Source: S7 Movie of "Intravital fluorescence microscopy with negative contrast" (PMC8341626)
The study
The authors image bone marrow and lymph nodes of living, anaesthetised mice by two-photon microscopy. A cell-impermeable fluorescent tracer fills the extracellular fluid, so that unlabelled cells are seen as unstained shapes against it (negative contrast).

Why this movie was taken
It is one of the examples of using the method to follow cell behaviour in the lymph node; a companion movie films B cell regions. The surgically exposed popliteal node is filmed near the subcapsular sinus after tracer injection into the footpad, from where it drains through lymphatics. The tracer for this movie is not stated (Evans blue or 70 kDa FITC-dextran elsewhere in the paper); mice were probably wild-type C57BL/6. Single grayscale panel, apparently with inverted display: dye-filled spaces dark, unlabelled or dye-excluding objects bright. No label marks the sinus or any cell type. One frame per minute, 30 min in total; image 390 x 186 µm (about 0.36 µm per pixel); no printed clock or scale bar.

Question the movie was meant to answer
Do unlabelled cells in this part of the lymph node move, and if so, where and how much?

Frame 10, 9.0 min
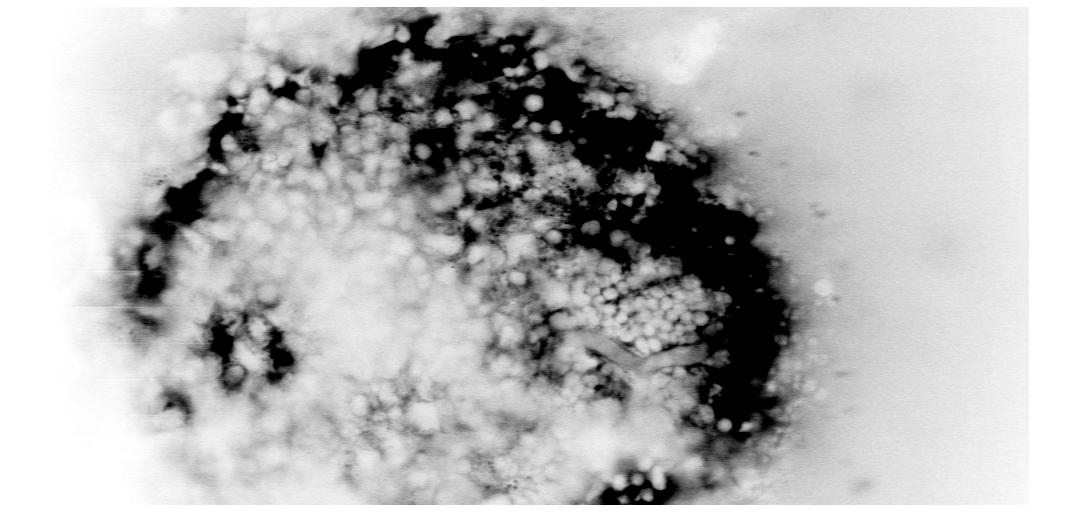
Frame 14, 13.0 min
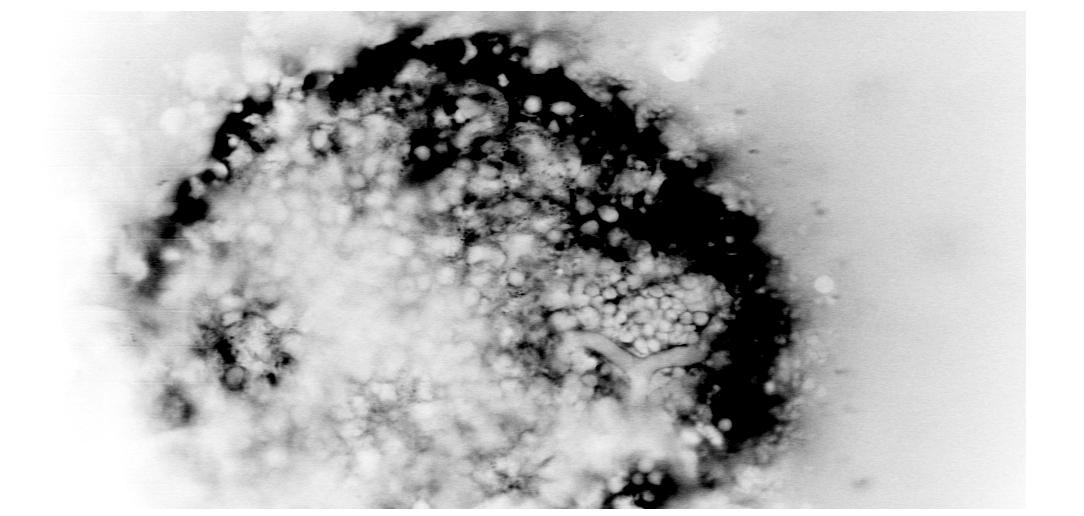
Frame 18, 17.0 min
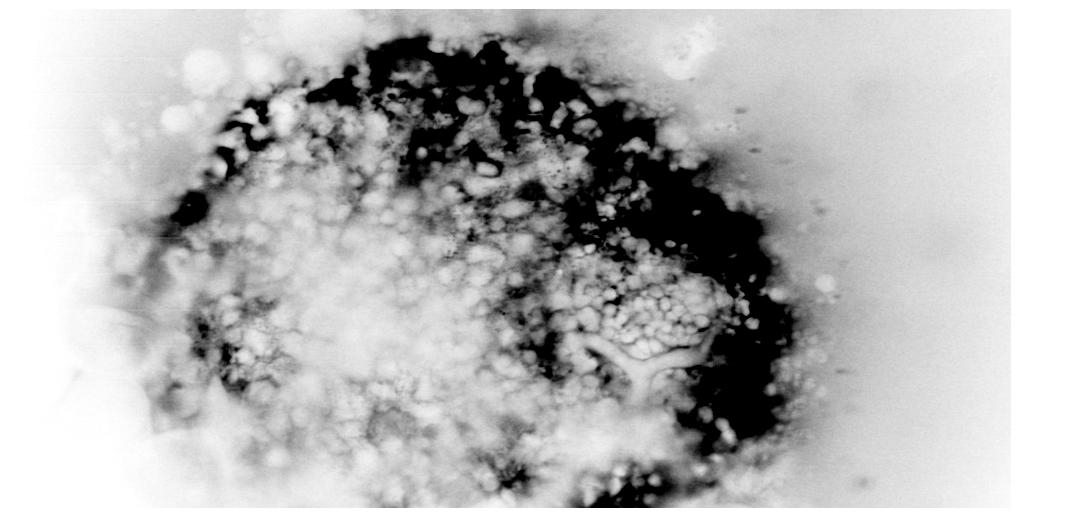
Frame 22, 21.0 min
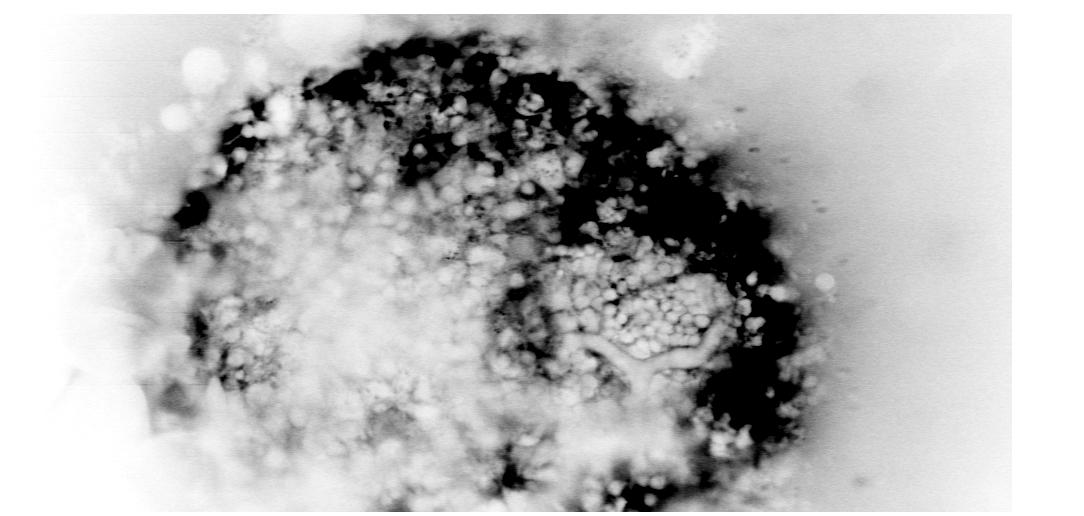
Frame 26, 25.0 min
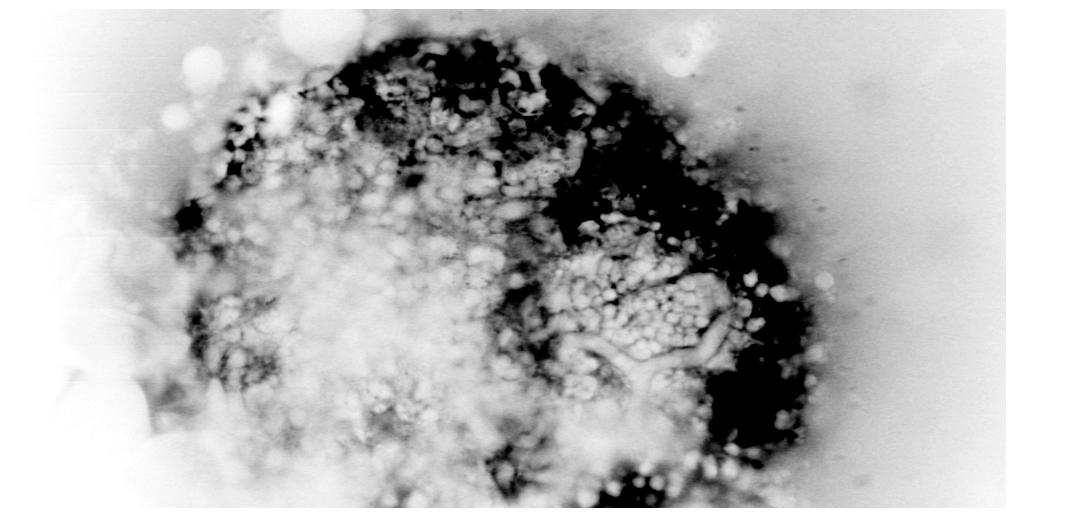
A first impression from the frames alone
A smooth round cell becomes lobed and lacy at one fixed spot. Seen: a bright, smooth cell is at this spot at 12-13 min and holds within a few µm through 15 min. It turns knobbly at 16 min and is a group of small lobes with tracer between them by 17-19 min. A compact clump then occupies the spot at 20-22 min. Inference: this order (smooth, lobed, compact) would fit a dying, blebbing cell, its engulfment by a sinus macrophage, or several small cells gathering on it. The notes describe a clump replacing a round cell here but do not consider cell death or engulfment. The nearby packed cells stay matchable, so a large depth change here is less likely, though a local one remains possible.

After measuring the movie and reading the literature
Round sinus cell becomes part of lobed clump
In the fluid-filled rim of one living mouse lymph node, one smooth round cell looks lobed and then part of a larger clump within minutes, but extra material appears on the side of a ragged neighbour that is breaking up, and the image plane shifts later, so the movie gives no good reason to call it cell death or engulfment.

What cannot be tested comes first: there is no death dye, macrophage label, z-stack or faster sampling, so neither death nor engulfment of this cell can be shown. This is one event in one mouse.

The sequence of shapes is real. A smooth body of about 35 square micrometres sits at one spot in the subcapsular sinus in frames 14-16, is knobbly at 17, broken-looking at 18-19, lacy at 20 and a clump from 21, with in-plane steps below half a pixel. That one cell passed through all these shapes is not shown.

Two changes overlap. Material is added: most of the gain at frames 17-18 lies above the body, on the side of a ragged mass that loses more than half its area between frames 15 and 17. Total bright area rises from about 40 to 76 square micrometres by frame 23. The body is also eroded: 93 to 80% of its pixels stay bright at a low threshold over frames 17-20, but only 74 to 34% at a high one, and all are bright again by frame 23. That erosion counts for true lobing and against my reading; its return counts against lasting fragmentation, though after frame 19 identity is uncertain.

A cell 9 micrometres away also goes lobed and back, with area loss rather than gain. Lobing here is therefore reversible and not a sign of death by itself, and joining does not explain every case. Across this movie 5 of 8 smooth-to-lobed steps came with area gain, against 1 of 40 others. Part of that is geometric, since merged outlines are less compact.

Depth is a partial confound. Frames 16-19 are well matched; the lacy-to-compact step from 20 to 21 falls on a plane change (cluster 0.83, floor 0.78), and spot continuity from 19 to 20 is 0.61. A depth proxy predicted neither spot nor neighbour, so depth is not claimed as the general cause.

The best account, partly inferred, is a meeting of several objects with some live reshaping. The other lymph node movie shows 0 of 15 such steps against 8 of 48 here, not a significant difference.

The source paper reports only greater motility in the sinus; Figs 2 and 5, S1 Fig and S1 Table do not show the event. The nearest paper opened describes lymphocytes clustering on sinus macrophages and macrophage blebbing in labelled explants. What is left is one unlabelled example in a living animal, of low interest.

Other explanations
(a) Reversible reshaping (ruffling, protrusions) of a live cell, or thin sectioning through its knobbly edge. For: neighbour lobes and recovers; the spot's body pixels are bright again by frames 21-23. Against: does not supply the extra area above. About 0.25, compatible with the best explanation.
(b) Apoptotic blebbing or fragmentation. For: smooth, lobed, lacy order; erosion of the frame-16 body from 74 to 34% at threshold 120 in frames 17-20. Against: total area rises, the same pixels are bright again at 21-23, and a neighbour in step with it recovers; kept maximum signal does not decide, as early apoptotic cells also exclude tracer. About 0.07.
(c) Engulfment by a sinus macrophage. For: ragged mass adjacent, larger clump at 21-23. Against: no cup or enclosure resolved; the mass shrinks as contact begins. About 0.05.
(d) Replacement in depth: the round cell leaves intact and another object rises. For: 0.61 continuity at 19-20 and the 20-21 plane change. Against for frames 16-19: spot correlations 0.80, 0.87, 0.79 with matched surroundings. About 0.08 for the whole sequence; cannot be excluded for frames 20-22.

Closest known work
Nearest: PMC3365896 (opened in passages). Same: SCS lymphocytes migrating over and clustering on CD169+ macrophages (clustering in 4 of 10 movies), and macrophages prone to fragment into blebs. Differs: labelled explants; the authors favour bleb acquisition during tissue preparation and did not see it in live imaging. What is left as new is only one unlabelled example, in a living mouse, of objects meeting beside a ragged mass, with no identities.
PMC9072412 (opened in passages): labelled memory B cells enter the SCS lumen, pause at macrophages and acquire CD169-labelled material in vivo.
PMC7614509 (opened in passages): labelled apoptotic germinal-centre B cells fragment and are captured by tingible body macrophages; different site, death demonstrated.
PMC6262026 (opened in passages): SCS macrophage death after adjuvant. PMC6881817 (opened in passages): neutrophil swarms at SCS macrophages after vaccination. No such stimulus is stated here.
PMC8341626 (source; opened): general SCS motility only.

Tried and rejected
In-plane drift as cause: rejected (steps of at most 0.4 px in frames 13-20). Repeated frames: none (every neighbouring pair differs). One plane oscillation driving all lobing: proxy not related to spot or neighbour (all p >= 0.06), so not claimed. Area conservation, the first reader's proposed check: fails. 'Intact core throughout', my own first reading: fails at threshold 120 in frames 19-20. S7 against S8 rate: not significant. A fixed bright dot at the floor stays findable in frames 10-26, weakest in frame 21.

